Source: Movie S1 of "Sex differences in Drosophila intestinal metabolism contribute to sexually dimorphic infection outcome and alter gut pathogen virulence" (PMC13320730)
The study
The authors feed adult male and female Drosophila melanogaster the gut pathogen Pseudomonas entomophila, or sucrose alone as control, and compare the sexes in survival, bacterial load, defecation, gut movement, gut metabolism and the bacterium's own response.

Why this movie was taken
It is one of four representative movies (female or male, sucrose or bacteria) from an ex vivo assay in which gut contractions are counted. This one is the uninfected female control: a gut from a w1118 iso female, 1 h after sucrose feeding, dissected and recorded in Schneider's medium. Single panel, greyscale; no fluorescent marker is mentioned, and the image looks like transmitted light (dark tissue on a bright background). The frames carry no sex or treatment label; identification rests on the file number and caption. The printed clock runs from 0 to 59.989 s over 61 frames, about 1 s apart; playback is 2 frames per second. Scale bar 100 µm.

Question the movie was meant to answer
Does the isolated gut of a sucrose-fed female contract during one minute, and if so how often and where?

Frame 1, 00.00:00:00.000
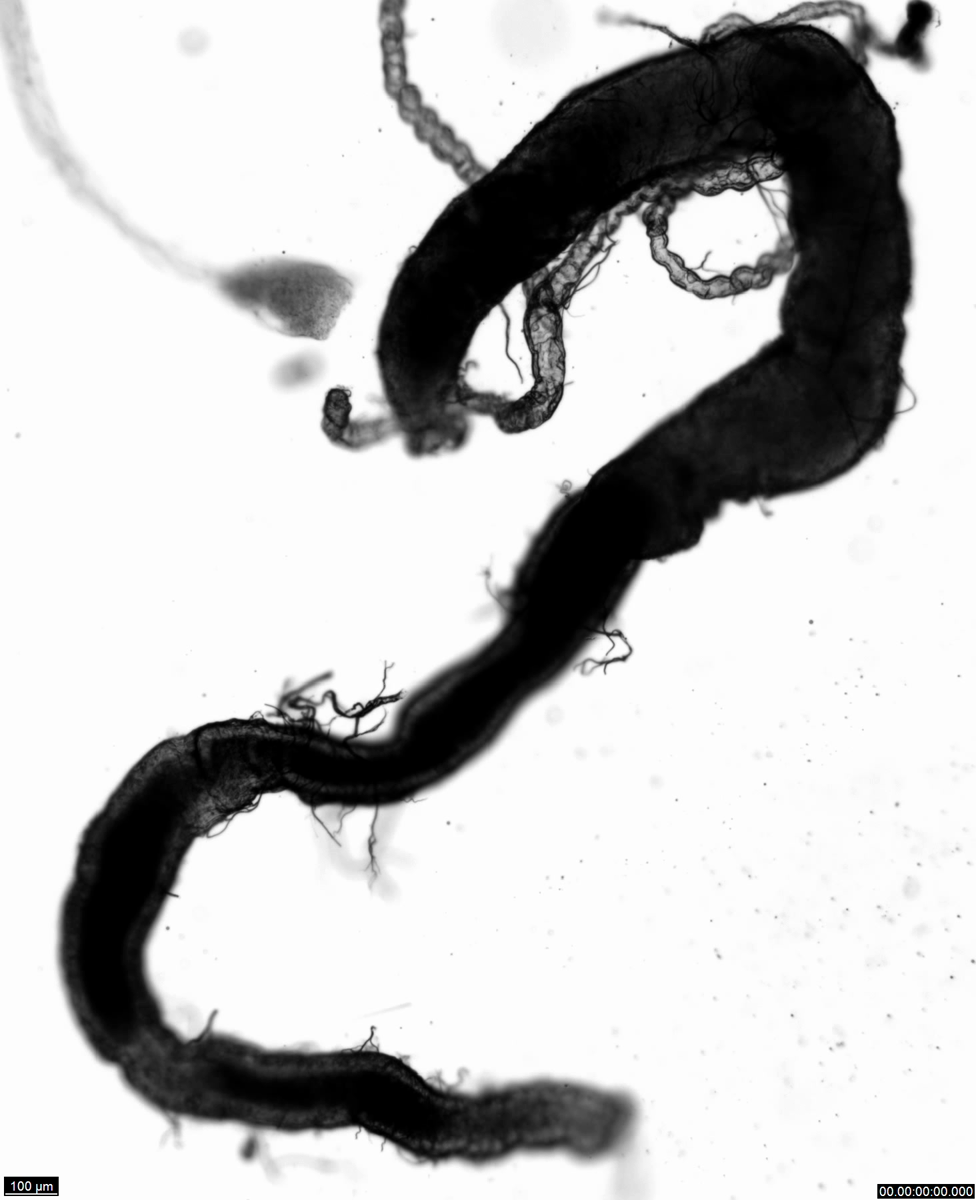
This is an isolated adult fly midgut: an epithelial tube of absorptive enterocytes, hormone-secreting enteroendocrine cells and stem cells, wrapped in striated visceral muscle. From other work, inner circular fibres narrow the tube and outer longitudinal fibres shorten it, so together they mix and move the contents. Nerves and gut peptides such as DH31 tune this activity, but removing the gut from the body cuts its links to the brain. The assay therefore asks what muscle, epithelium and any remaining local nerve endings can do alone, setting a female baseline for comparison with infection and with males.

The gut keeps its tubular shape. Broken tracheal branches still cling to it, and beaded Malpighian tubules run beside the broad segment and seem to converge near its free end. That end is thus probably posterior, and the far end of the narrow segment anterior, though the broken ends leave this uncertain.

In the narrow segment, paler walls enclose an opaque core, probably luminal contents. The core is interrupted at two bends, and the wall looks puckered at the upper one, where circular muscle may be squeezing. A fixed fold or an empty stretch would look the same, so one frame cannot establish contraction.

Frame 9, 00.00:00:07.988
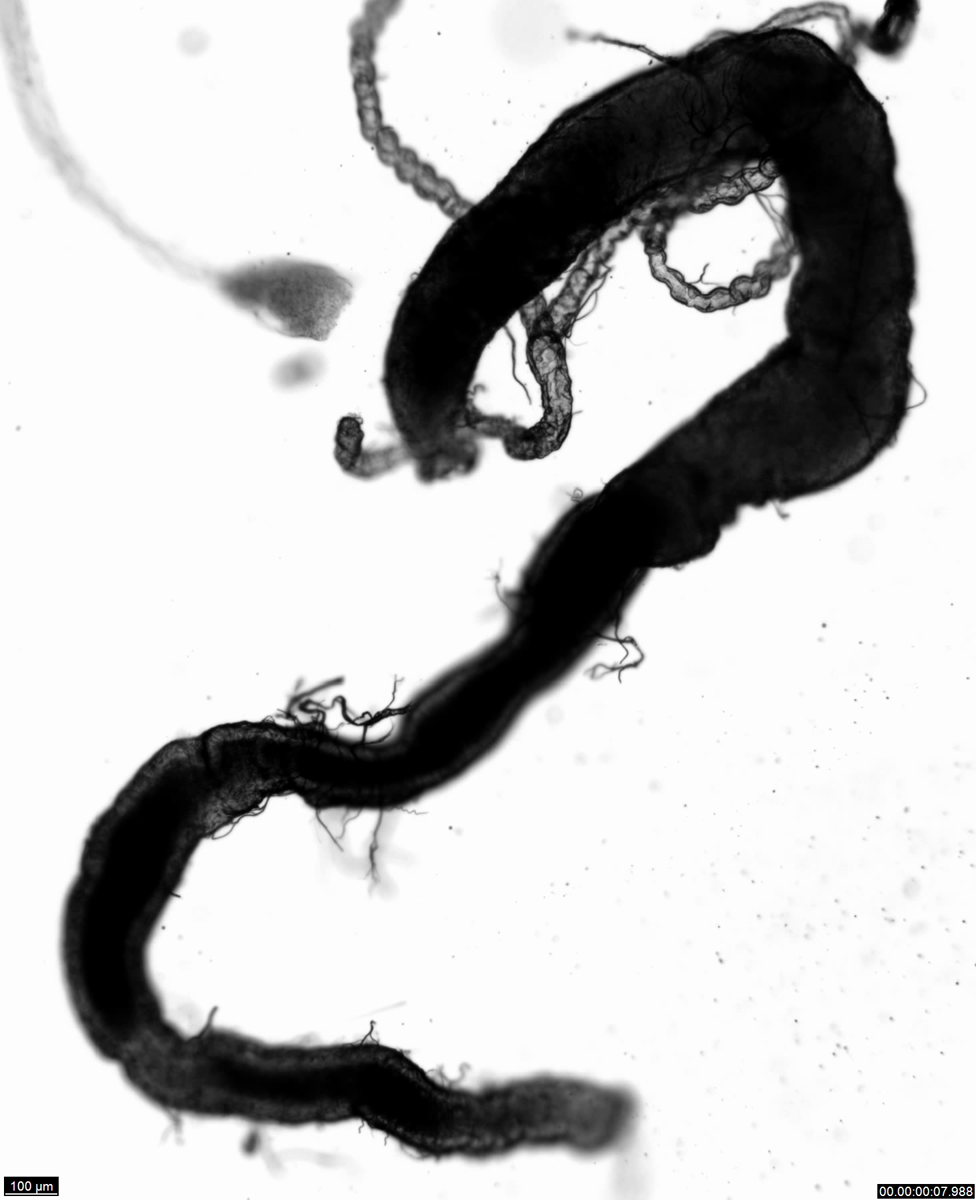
The gut moves mostly as a whole over these eight seconds, with no ring of circular-muscle squeezing. The broad segment swings without recoil but unevenly, fastest around 2-4 s, carrying its free end about 50 µm along with the attached tubules while its width stays nearly constant. The far end of the narrow segment moves only about 10 µm and the stretch in between 20-30 µm, so the gut turns and bends rather than the field drifting. Longitudinal fibres shortening at a bend could turn the tube this way, but a small particle in the nearby medium moves with the gut, so passive flow or relaxation after mounting is just as plausible.

The anterior limb makes one small step of about 7 µm between 6 and 7 s and does not return, so it is not a squeeze-and-relax cycle either. The puckered upper bend keeps nearly the same shape and its gap in the core persists, which favours a fixed fold or a sustained contraction over a brief squeeze. The shift reveals two tubules joining a common stem, probably the ureter, near the broad segment's free end, strengthening its identification as posterior.

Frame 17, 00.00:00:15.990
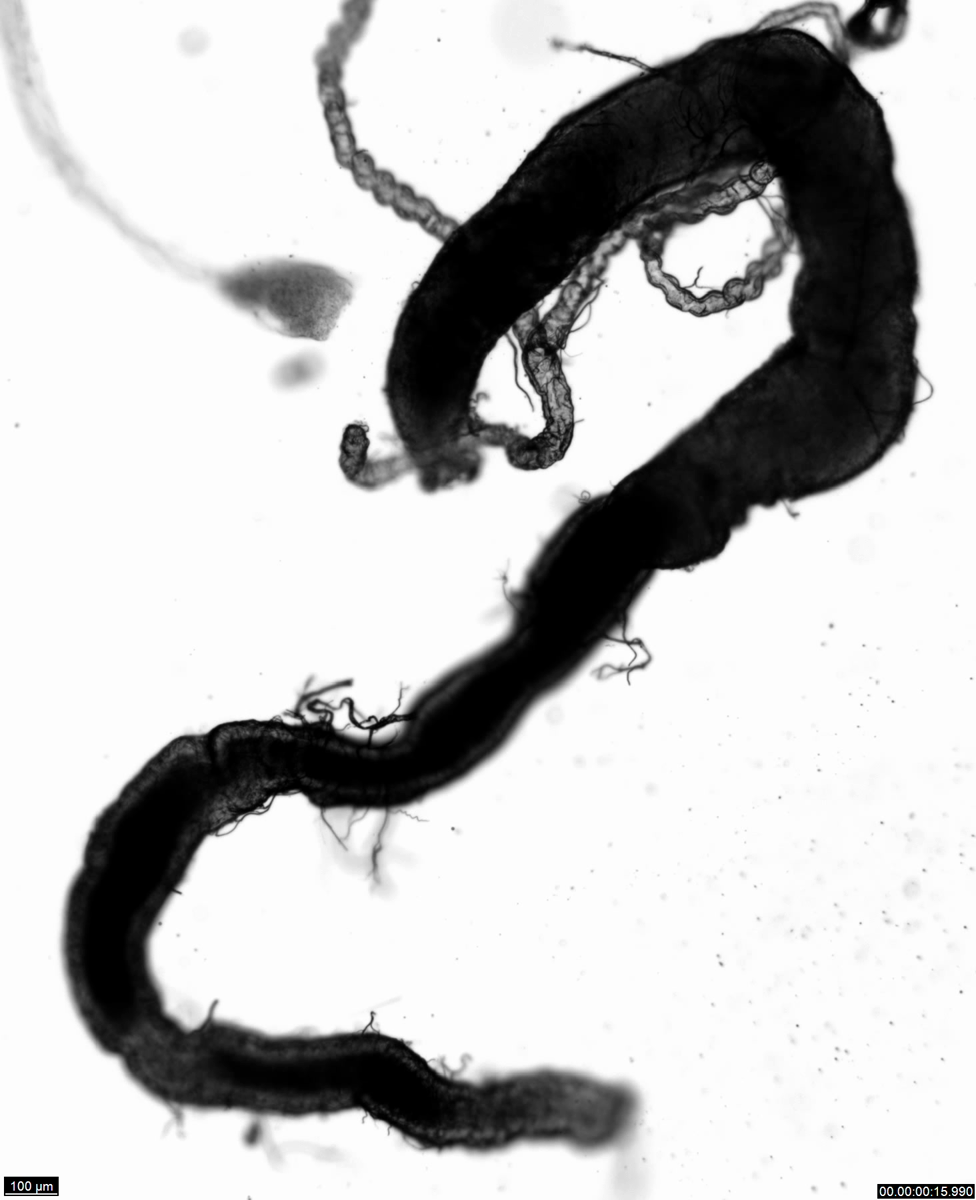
The gut tube shows no contraction cycle over this second eight seconds. The broad segment keeps turning, its free end moving only about 20 µm compared with about 50 µm before and mostly in the first two seconds, and its width and the narrow segment's constrictions hold. A twitch of visceral muscle should shorten or pinch the wall and then relax within seconds. This slowing turn without recoil fits better with the gut settling passively. A nearby particle again moves with it, while a detached piece of tissue stays put, so the stage is not drifting. The anterior limb begins to swing toward the limb above it, by about 17 µm, half of that in one step at 15-16 s.

The ureter behaves differently. Near 11 s it slides about 10 µm along its own axis toward its attachment and then back, while the gut does not reverse. It keeps its length, so bending or shortening of the short stretch joining it to the gut probably moves it. The fly ureter carries circular and longitudinal muscle [PMC7093152], so this may be a muscle twitch. The loose Malpighian tubule swings farther than the gut, mostly in the first few seconds, probably carried by flow or by the tissue holding its base.

The puckered bend has now held for 16 s, further favouring a fold or sustained tone over rhythmic squeezing.

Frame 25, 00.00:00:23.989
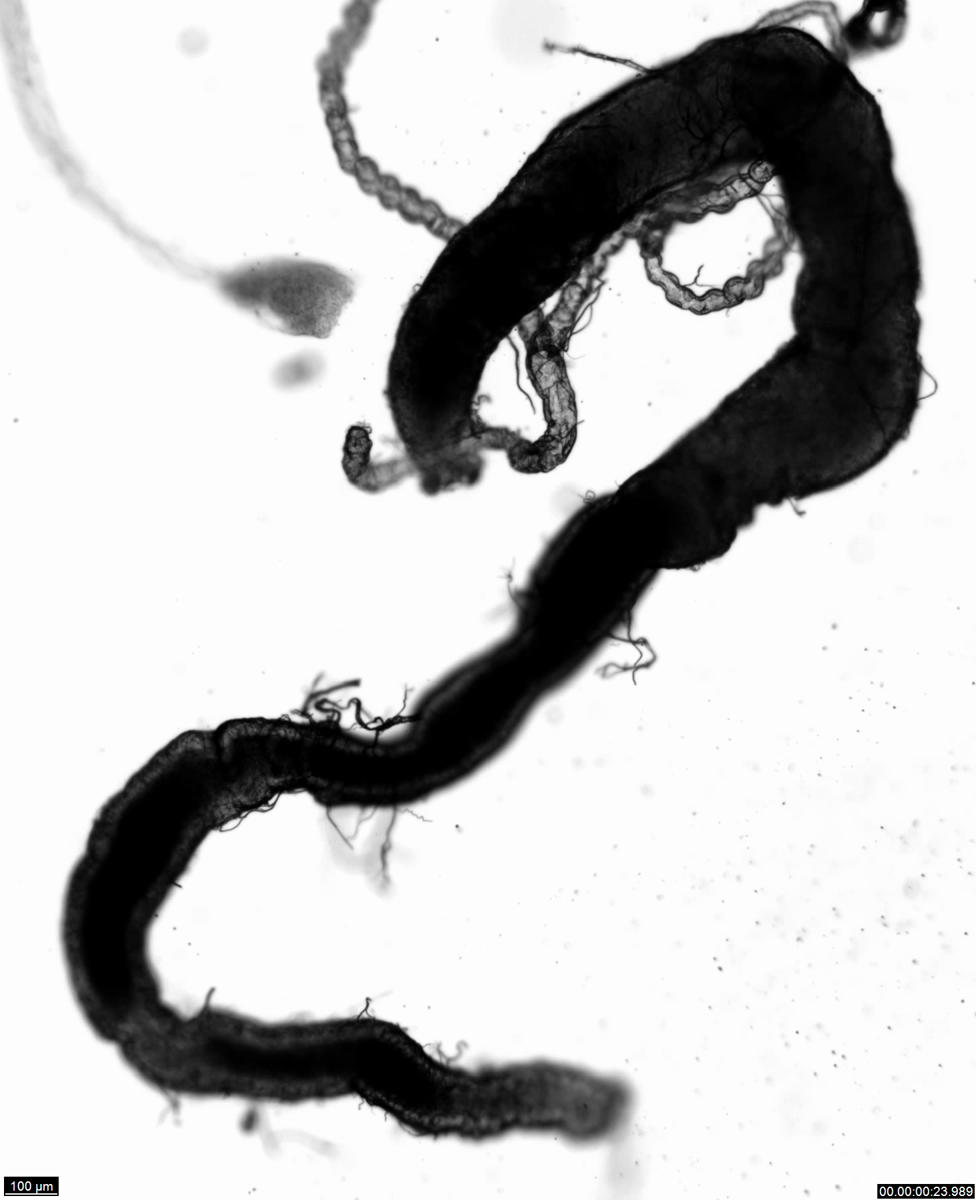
The gut's broad segment has almost stopped swinging: its free end moves only about 6 µm, as expected if a passive settling motion has run down. The narrow segment is now the more active stretch. Its C-shaped loop closes, with the anterior limb shifting about 25-30 µm toward the limb above it while the inner wall of the curve moves only about 12 µm. The limb advances in small steps, the clearest at 18-19 s and 20-21 s and each about 6-9 µm, and does not recoil.

Because different stretches of the narrow segment move by different amounts, stage drift cannot explain it. Longitudinal fibres may be shortening in brief pulls, and the crease at the puckered bend looks a little sharper, which would fit the wall buckling. Debris beside the anterior limb moves with it, though, so a tug, flow or slipping against the glass remains possible. No ring of narrowing forms or travels, but the pale gap at the upper bend is slowly becoming smaller.

The ureter does make reversing movements. It slides 5-13 µm along its axis and back, with peaks near 19, 21 and 23 s, carrying the tubules that join it while the adjoining gut wall stays still. Such local repeated cycles look like muscle rather than settling, probably in the lowest ureter, where it joins the gut.

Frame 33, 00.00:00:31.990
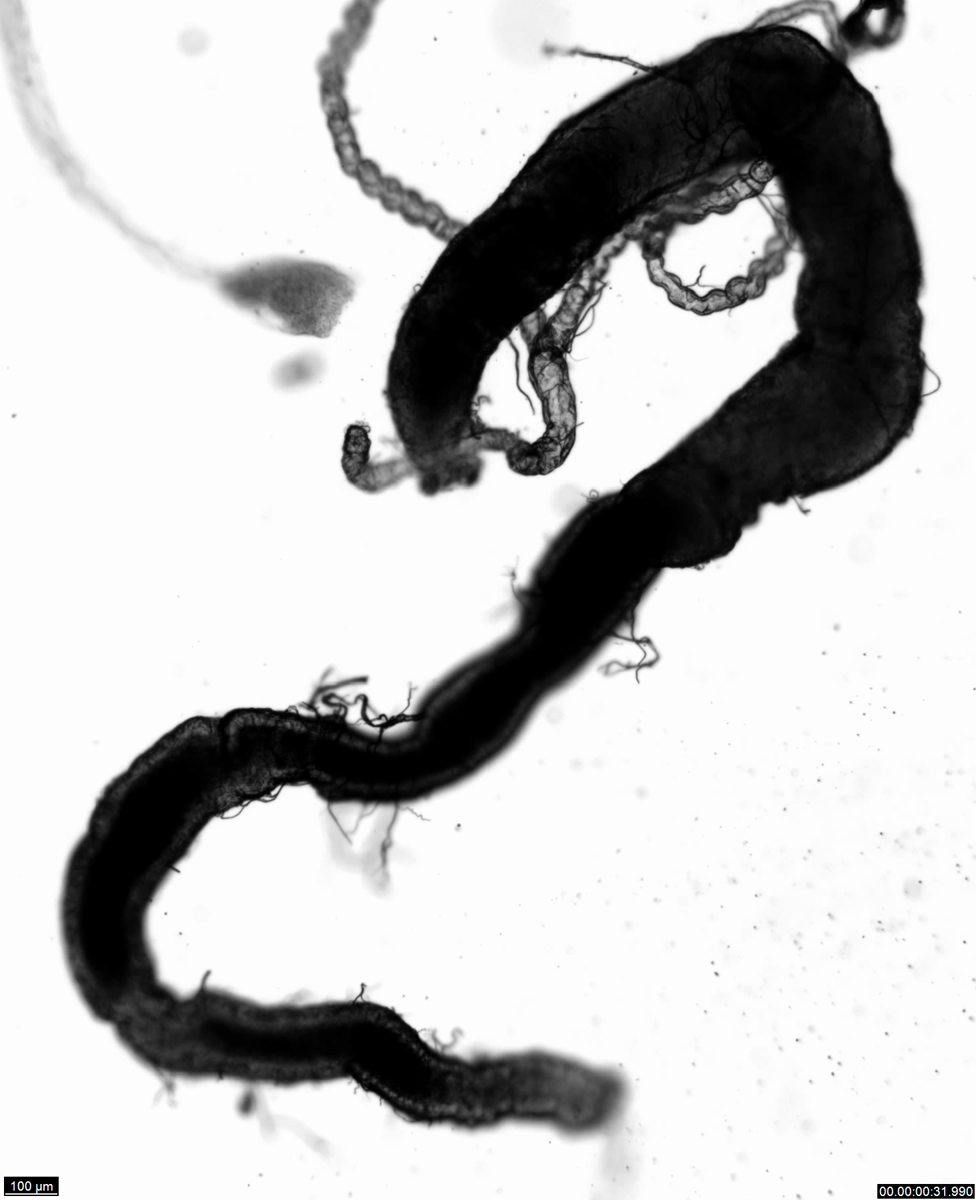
The narrow, probably anterior, segment keeps moving while the free end of the broad segment nearly rests, so the swing is local. Over these eight seconds the anterior limb shifts about 30 µm toward the creased upper bend and the bend itself about 25 µm the same way. Much of this comes in two steps, about 9 µm at 26-27 s and about 20 µm at 29-31 s, with no movement just after the second. The far end moves less, so the loop swings and closes a little. No recoil follows, so these are not countable squeeze-and-relax cycles; brief longitudinal pulls that then hold, or a tube sticking and slipping as it uncoils, would look the same.

The crease on the outer side of the bend also looks tighter. Closing a loop should stretch its outer wall, so my earlier idea that closure buckled it is weak; longitudinal fibres shortening there, or a push from the neighbouring gut, fits better. Specks close to the limb move with it by about 20-30 µm, but particles far from the gut drift steadily and slowly the other way. The moving gut thus probably drags nearby fluid, rather than a general current pushing the gut. The core's gap at the upper bend keeps shrinking, with no travelling ring.

The ureter goes on sliding to and fro by 6-9 µm, peaking near 25, 27 and 30 s, against a nearly still gut wall.

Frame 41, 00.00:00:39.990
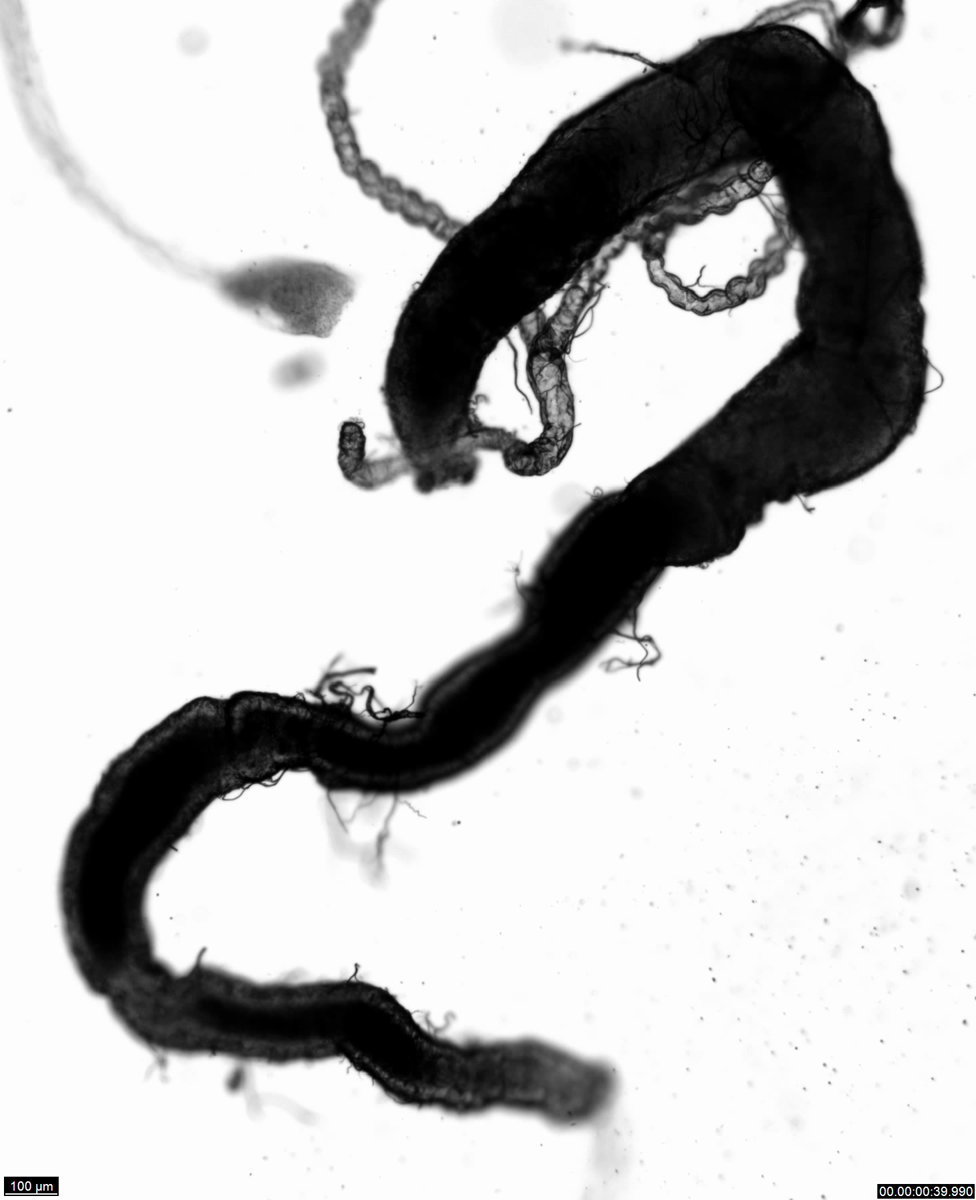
The gut's narrow loop swings again, nearly as one piece and in jerks. The creased bend and the anterior limb both shift about 35-40 µm toward the broad segment, so the gap between them changes little; the far end moves less. About 25 µm of the limb's shift comes at 34-36 s, its fastest movement so far, and another 10 µm at 37-38 s, with no recoil. Local longitudinal shortening within the loop should have changed its curvature more, so the loop was probably swung by events in the stretch joining it to the broad segment, either muscle pulling there or a sudden release of elastic strain.

Specks beside the loop move the same way in the same seconds but less far, while distant particles keep their slow opposite drift. A burst of flow should also have reached those particles, so the gut is more likely moving the fluid than being carried by it.

The crease and wall widths hold, and the core's gap at the upper bend is now clearly smaller than at the start. The ureter makes another sharp excursion of about 6 µm and back near 35 s, and the broad segment's free end starts to drift back, by about 9 µm. After 40 s, the gut tube has shown no clear squeeze-and-relax cycle or propulsion of contents, though longitudinal tugs remain possible.

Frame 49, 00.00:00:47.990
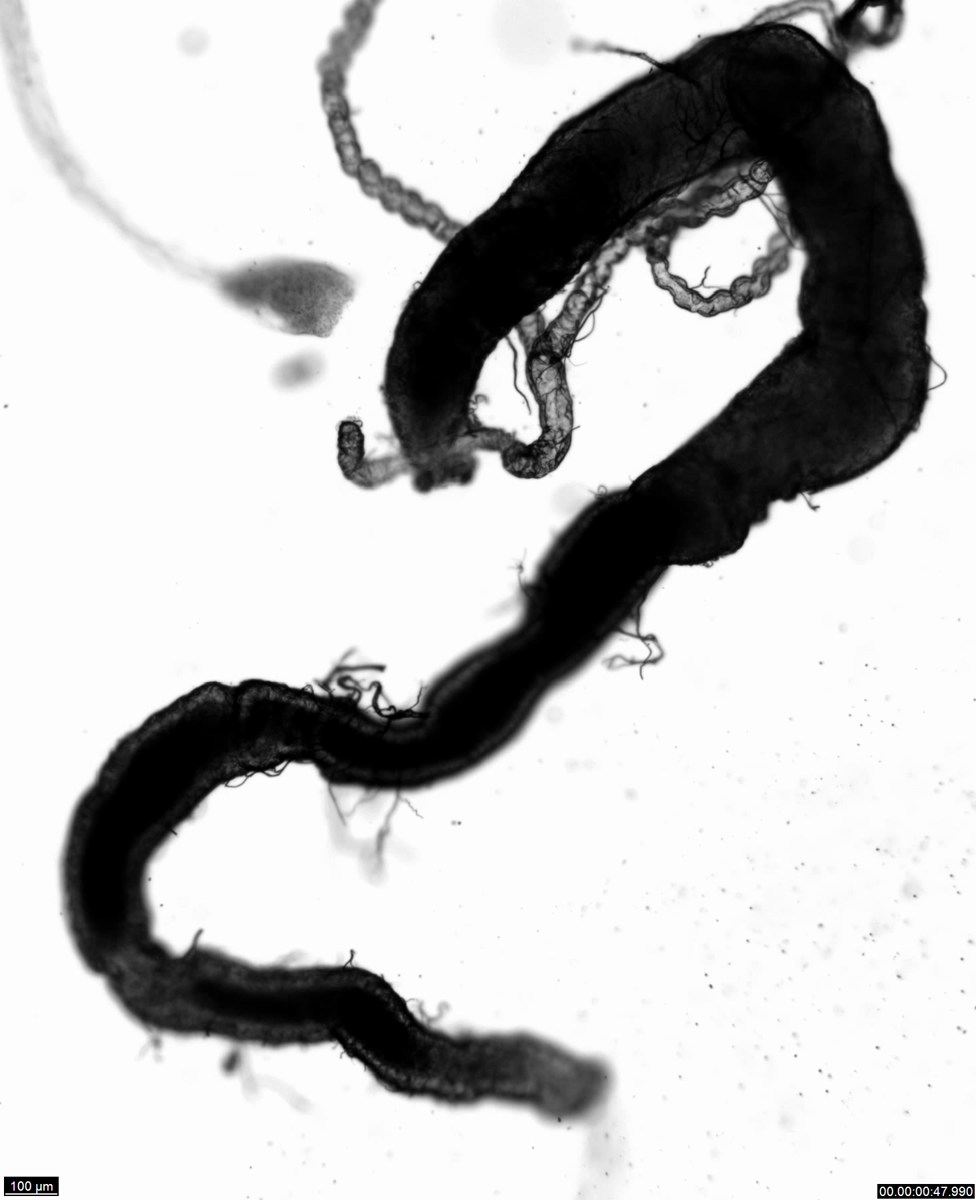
The gut tube makes no contraction cycle in this interval either. The narrow loop continues its swing toward the broad segment in the same direction and somewhat less far. The anterior limb shifts about 30 µm and the creased bend about 25-30 µm, more than half of the limb's shift coming at 41-43 s, without recoil. The broad segment's free end barely moves.

The stretch joining the two segments moves much less, so the loop seems to pivot at the shallow bend beside the tracheal tuft. Longitudinal-muscle shortening on the concave side there could lever it round, but elastic uncoiling after dissection would do the same. A particle just below that bend hardly moves, which argues against strong flow unless it sits on the glass.

The ureter is not still: it slides several micrometres toward its attachment by 45 s and partly back by 47 s. This slower excursion breaks the quick to-and-fro seen earlier, so any muscle rhythm there is irregular.

The crease moves with the wall. The gap in the opaque core at the upper bend has closed to about half its first extent, as contents creep in or the wall folds over it, but no constriction travels. A crease held for 48 s is probably a fold or sustained tone, not a countable squeeze.

